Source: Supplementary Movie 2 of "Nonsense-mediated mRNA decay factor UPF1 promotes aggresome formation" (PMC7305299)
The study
The authors work on mammalian cells and ask whether UPF1, a factor in nonsense-mediated mRNA decay, has a role in how misfolded polypeptides are handled. Such polypeptides can collect in the aggresome, a perinuclear compartment without a membrane. CTIF is one member of a protein complex (CTIF, eEF1A1, DCTN1) linked to aggresome targeting.

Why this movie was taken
It goes with the single-particle tracking of CTIF aggregates in live mouse embryonic fibroblasts transiently expressing GFP-CTIF (green), imaged by line-scan confocal microscopy at 37 °C. Two panels: left, DMSO (solvent control); right, MG132 (proteasome inhibitor, given for less than 2 h before imaging). Small green spots are GFP-CTIF aggregates; the paper treats the large brightest area as the aggresome. Microtubules are not shown. Images were recorded every 100 ms; no clock is printed and the playback speed is not stated. Each panel has a white scale bar, whose length is not given for this movie.

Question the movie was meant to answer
How do individual GFP-CTIF aggregates behave over time in each condition, and does proteasome inhibition make any difference?

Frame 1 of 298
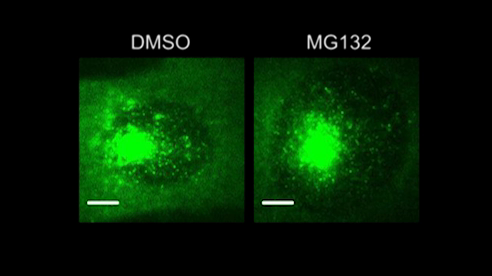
Each fibroblast is handling misfolded polypeptides that have escaped degradation. From other work, eEF1A1 recognises such polypeptides, and CTIF links them through the dynactin subunit DCTN1 to dynein, which walks along microtubules toward their minus ends near the centrosome [PMC5467238]. Small aggregates delivered there build the aggresome, which sequesters them and can later be cleared by autophagy. MG132 blocks the proteasome, so more misfolded protein should need this route; the experiment asks whether individual GFP-CTIF aggregates then move differently, for instance in longer directed runs rather than random, confined jiggling.

Both cells already hold one large aggresome, so its presence alone does not separate the conditions; the DMSO cell probably formed its own because GFP-CTIF is overexpressed. In each, many small aggregates surround the aggresome and crowd at its margin, as expected if they gather or dock there. Most lie within a darker oval that is probably the nucleus, compact beside the DMSO aggresome and broader and fainter in the MG132 cell, so they are probably in cytoplasm just above or below it. Diffuse GFP-CTIF, presumably unaggregated, is stronger in the DMSO cell, while the MG132 cell has finer aggregates scattered more widely; with one cell each, expression level could explain this. The aggresome signal is saturated, hiding its interior, and a single frame cannot show which aggregates are moving.

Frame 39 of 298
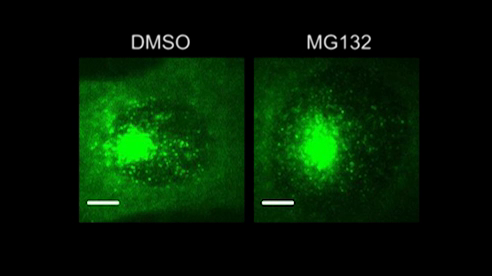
Most CTIF aggregates are held in place and a few are being carried, in both fibroblasts. Many jiggle around one site for seconds, which suggests tethering or crowding. Others move in straight, steady runs, too directed for free diffusion and probably pulled along microtubules by motors. In the MG132 cell, an aggregate far from the aggresome runs toward it over about 0.4 of the scale bar in roughly a second, if each movie frame is one 100 ms recording. Another stays still for most of a second and then runs outward about as far. In the DMSO cell, one runs outward over the presumed nucleus, then turns back. Runs therefore go both ways, as when dynein competes with an opposing, probably kinesin, motor.

The aggresomes keep their places. In the DMSO cell, a larger patch near the upper edge of the presumed nucleus also stays put while growing fainter; it is probably a cluster that is tethered or too bulky to diffuse far. The saturated core of each aggresome shrinks, more with MG132. As signal also falls steadily across each cell, bleaching explains this better than clearance.

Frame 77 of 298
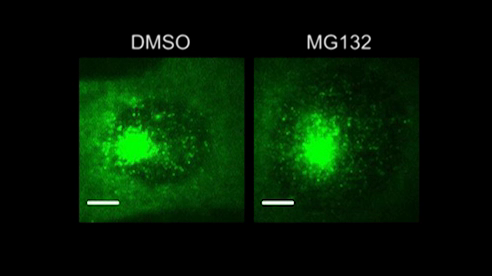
A CTIF aggregate in the DMSO fibroblast makes a clear directed run, the motion expected of motor-driven delivery. It leaves a group over the presumed nucleus and travels almost straight for about 1.2 s, covering some 0.7 of the scale bar and ending closer to the aggresome, where it stops beside other aggregates short of the margin. Thermal jostling would not hold one direction for so long. In the MG132 cell an aggregate also runs for about a second, mostly sideways around the aggresome, and then stops. Transport is thus active in both conditions, but it does not always lead straight to the aggresome.

Several aggregates in the DMSO cell then form a thin, curved row from near the aggresome margin outward across the presumed nucleus. It is clear for about half a second, and part of it returns soon afterwards. They could share a microtubule track, but microtubules are unlabelled.

Aggregates over the presumed nucleus become dimmer, with no mass stream into the aggresome, as expected with bleaching. The cluster at the upper nuclear edge stays in place and dim. With MG132, the saturated core recedes further, exposing a granular upper part, as expected if the aggresome is packed from small aggregates.

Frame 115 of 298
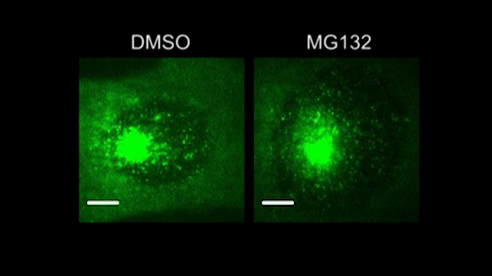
CTIF aggregates in both fibroblasts alternate between waiting and running. In the DMSO cell, one aggregate travels across the presumed nucleus toward the aggresome for about 1.4 s, covering more than half the scale bar, and reaches the crowded fringe at the margin, where it can no longer be told apart. Another sits still for about a second and then sets off inward. In the MG132 cell, one runs inward for about 1.6 s over some 0.65 of the scale bar, while another waits, steps outward and waits again. Such stop-and-go movement fits aggregates that attach to and detach from microtubule motors, or are held by tethers between runs. It occurs with and without MG132.

The DMSO aggresome keeps its place while its edge changes, suggesting a stable core with a looser coat. The tongue of merged signal on its nucleus-facing side gives way to separate aggregates, which form a fringe and then a few short rows reaching outward. The arriving aggregate shows that delivery to this coat can contribute, but entry into the core is hidden by saturation.

The cluster near the upper nuclear edge stays put, slightly elongated and somewhat brighter despite bleaching; it may be shifting into focus or gaining CTIF. With MG132, the upper aggresome looks more granular as its saturated core contracts.

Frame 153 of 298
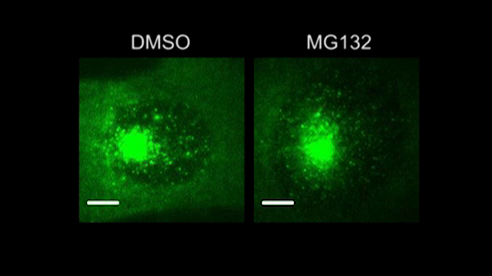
Small CTIF aggregates keep making short runs in both fibroblasts, and not all head for the aggresome. In the MG132 cell, one that had been nearly still runs inward for about a second over half the scale bar and merges visually with the aggresome's outer haze. In the DMSO cell, one on the side facing away from the nucleus runs outward, halts for about a second and runs on. Another, above the aggresome, waits and then runs past it sideways. Inward runs fit dynein; outward and sideways ones could reflect an opposing motor or microtubules that do not point at the aggresome.

At the DMSO margin, the short rows on the nucleus-facing side break up within roughly a second into a loose fringe that is reshuffled from moment to moment. The rows are therefore passing arrangements of aggregates and not a lasting structure.

The cluster near the upper nuclear edge again stays in place while its neighbours rearrange, rounder and no dimmer than before. The saturated DMSO core draws in slightly. With MG132, the core shrinks further and the scattered fine aggregates fade. Dimming of the whole field in both cells points to bleaching rather than clearance by either cell.

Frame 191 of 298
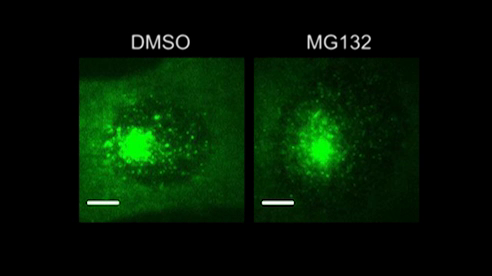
The DMSO fibroblast builds up brighter CTIF clusters on the aggresome side facing away from the nucleus. Separate aggregates were already there; they become brighter and more clustered over about three seconds and stay at roughly the same distance from the core while their outlines change. Aggregates may be gathering there, and early in this interval one does run inward on this side for about half a second. A small focal shift could also brighten the group, though bleaching could not.

The saturated DMSO core does not regain area; it keeps shrinking slowly as its outline becomes knobbly, with aggregates abutting it. This fits a dense core whose coat becomes visible as the signal falls below saturation. The cluster near the upper nuclear edge remains in place and bright, so tethering still fits.

With MG132, the core keeps shrinking and the scattered aggregates grow faint, while a short, elongated aggregate persists at the aggresome's upper end. Directed movement continues there too: one aggregate above the aggresome runs outward for about 1.3 s, and another moves inward. The difference between the cells is again in brightness and arrangement, while both show runs in both directions over the movie so far.

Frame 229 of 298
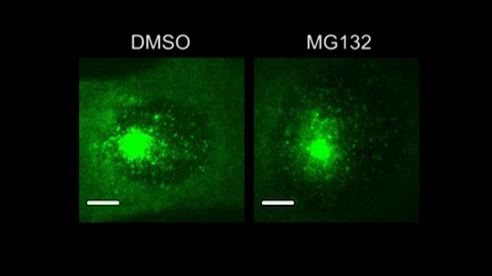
A string of CTIF aggregates in the DMSO fibroblast leaves the core's nucleus-facing corner and then partly returns. It extends toward the cluster at the upper nuclear edge within about half a second, separates from the core for about a second, and part of it moves back while the rest fades or stays near the margin. Material at the aggresome surface can thus move out as well as in, perhaps pulled along a microtubule, so the coat is not a one-way trap.

Directed runs continue in both cells. A DMSO aggregate crosses the presumed nucleus toward the aggresome for about a second, and an MG132 aggregate that had been still runs inward over about half the scale bar in 1.3 s, joining a brighter group short of the core.

On the DMSO aggresome's other side, the separate clusters last for about two seconds and then give way to smaller aggregates, some in a slanting row that reaches the core margin. The clusters were therefore short-lived or left the focal plane. The row could be aggregates sharing a microtubule, though no run along it is clear. The core keeps most of its bulk, with a ragged edge, and the cluster at the upper nuclear edge stays in place, slightly dimmer.

With MG132, the core shrinks slowly, and the elongated aggregate at its upper end now looks like separate spots.

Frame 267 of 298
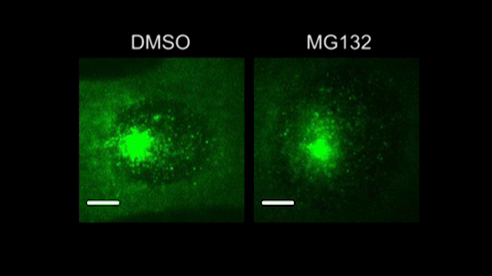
The aggresome margin is remodelling in both fibroblasts while each aggresome holds its position. With MG132, the compact core becomes angular: it extends a short projection on its lower side, which recedes as another forms on one flank and persists to the end of this interval. Small CTIF aggregates docking or packing unevenly there could produce this, but so could aggregates shifting through focus, and none can be followed into the core.

The site at the upper end of the MG132 aggresome looks elongated again and then shrinks to a fainter spot without leaving; it is probably tethered. A small pair of aggregates beside the core also lingers, so limited mobility is not unique to DMSO. Clear runs in the MG132 cell are now few, but its aggregates have faded so much that runs would be missed.

In the DMSO cell, the core becomes more lobed. On its side facing away from the nucleus, an aggregate moves outward along the slanting row within about half a second, brightens an outlying site for about a second and then vanishes, probably by leaving focus. This path therefore carries outward movement too. Over the presumed nucleus, another aggregate waits and then runs inward for about a second. The upper nuclear cluster stays put.

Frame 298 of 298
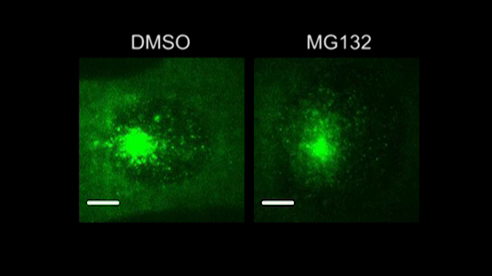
Directed transport of CTIF aggregates continues to the end in both fibroblasts. In the DMSO cell, one aggregate runs for about 1.5 s along the nuclear rim over some 0.65 of the scale bar, ending nearer the aggresome. Another crosses the presumed nucleus to the aggresome's crowded margin, the closest the movie comes to showing a delivery; fusion cannot be seen there because the signal is saturated. In the MG132 cell, two faint aggregates also curve or run inward, so the route still works under proteasome inhibition.

On the DMSO aggresome's side facing away from the nucleus, aggregates again line up beyond the margin to the same outlying site, which is bright at the end. Repeated use of one place fits a shared microtubule with traffic along it, but tethered aggregates drifting through focus could do the same. The core's nucleus-facing edge briefly becomes pointed and then ragged, while aggregates crowd its lower margin, consistent with reversible packing at the surface. The upper nuclear cluster stays put, the clearest case of restrained mobility.

With MG132, the core's saturated area shrinks further, but the projection on its flank keeps its brightness to the end, so it is a lasting feature. The pair beside the core is reduced to one faint spot. Both aggresomes persist amid aggregates that mostly wait and sometimes run; one cell per condition shows no clear MG132 effect on these runs.

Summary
Fibroblasts gather misfolded polypeptides into an aggresome. From other work, eEF1A1 recognises them, and CTIF and DCTN1 link them to dynein, which moves toward microtubule minus ends near the centrosome [PMC5467238]. Proteasome inhibition should send more protein this way.

Both cells already hold an aggresome at frame 1, and each keeps its position to frame 298, about 30 s if each frame is one 100 ms recording. Most small GFP-CTIF aggregates are confined: of those followed for at least 2 s, about 70% stay near one site in each cell. Others wait and then make straight runs of about 1 to 2 s, for example at frames 40-52 and 261-276 in the DMSO cell and 98-114 and 197-210 in the MG132 cell. Some runs reach the crowded margin, but saturation hides any fusion. The saturated core shrinks throughout in both cells, more with MG132, whose upper part looks granular by frame 77. Signal falls steadily across both fields, faster with MG132, and correcting for this removes most of the shrinkage, so bleaching is the main cause.

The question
The movie answers the first part. Individual CTIF aggregates alternate between confinement and directed runs in both conditions. Automated tracking finds about 50 runs in each cell, against 3 or fewer when frame order is scrambled. Runs go both ways but more often inward: away from the margin, 31 inward and 9 outward with DMSO, 23 and 14 with MG132. Their typical speed is about 0.4 scale-bar lengths per second in both.

It shows no clear MG132 effect on number, speed or direction of runs. The inward excess is weaker with MG132, but with one cell per condition, dimmer aggregates and faster bleaching there, this is not evidence of a difference. Many matched cells are needed.

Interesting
First, single aggregates pause, run and sometimes reverse, as one does in the DMSO cell at frames 18-36. Opposing motors on one aggregate could explain this; purified dynein and kinesin on one vesicle are enough to give runs, pauses and reversals [PMC10662051]. The movement is clear, the motors are a guess. Dynein or kinesin inhibition with labelled microtubules would test it.

Second, material can leave the DMSO aggresome's edge: a string extends from its nucleus-facing corner at about frames 190-196 and partly returns by about frame 212. On the other side, an aggregate moves outward to an outlying site at frames 239-244, and that site is bright again at frame 298. The coat may exchange with its surroundings in both directions. My confidence is moderate for the movement and low for release from the core. Photoactivating aggresome GFP-CTIF would test it.

Third, the DMSO cluster at the upper nuclear edge stays in place while neighbours run, and brightens between about frames 73 and 201 although the field bleaches. It may be anchored and gaining CTIF, or shifting into focus. Its persistence is clear; the cause is a guess. Three-dimensional tracking with labelled vimentin, microtubules and nuclear envelope would separate these.

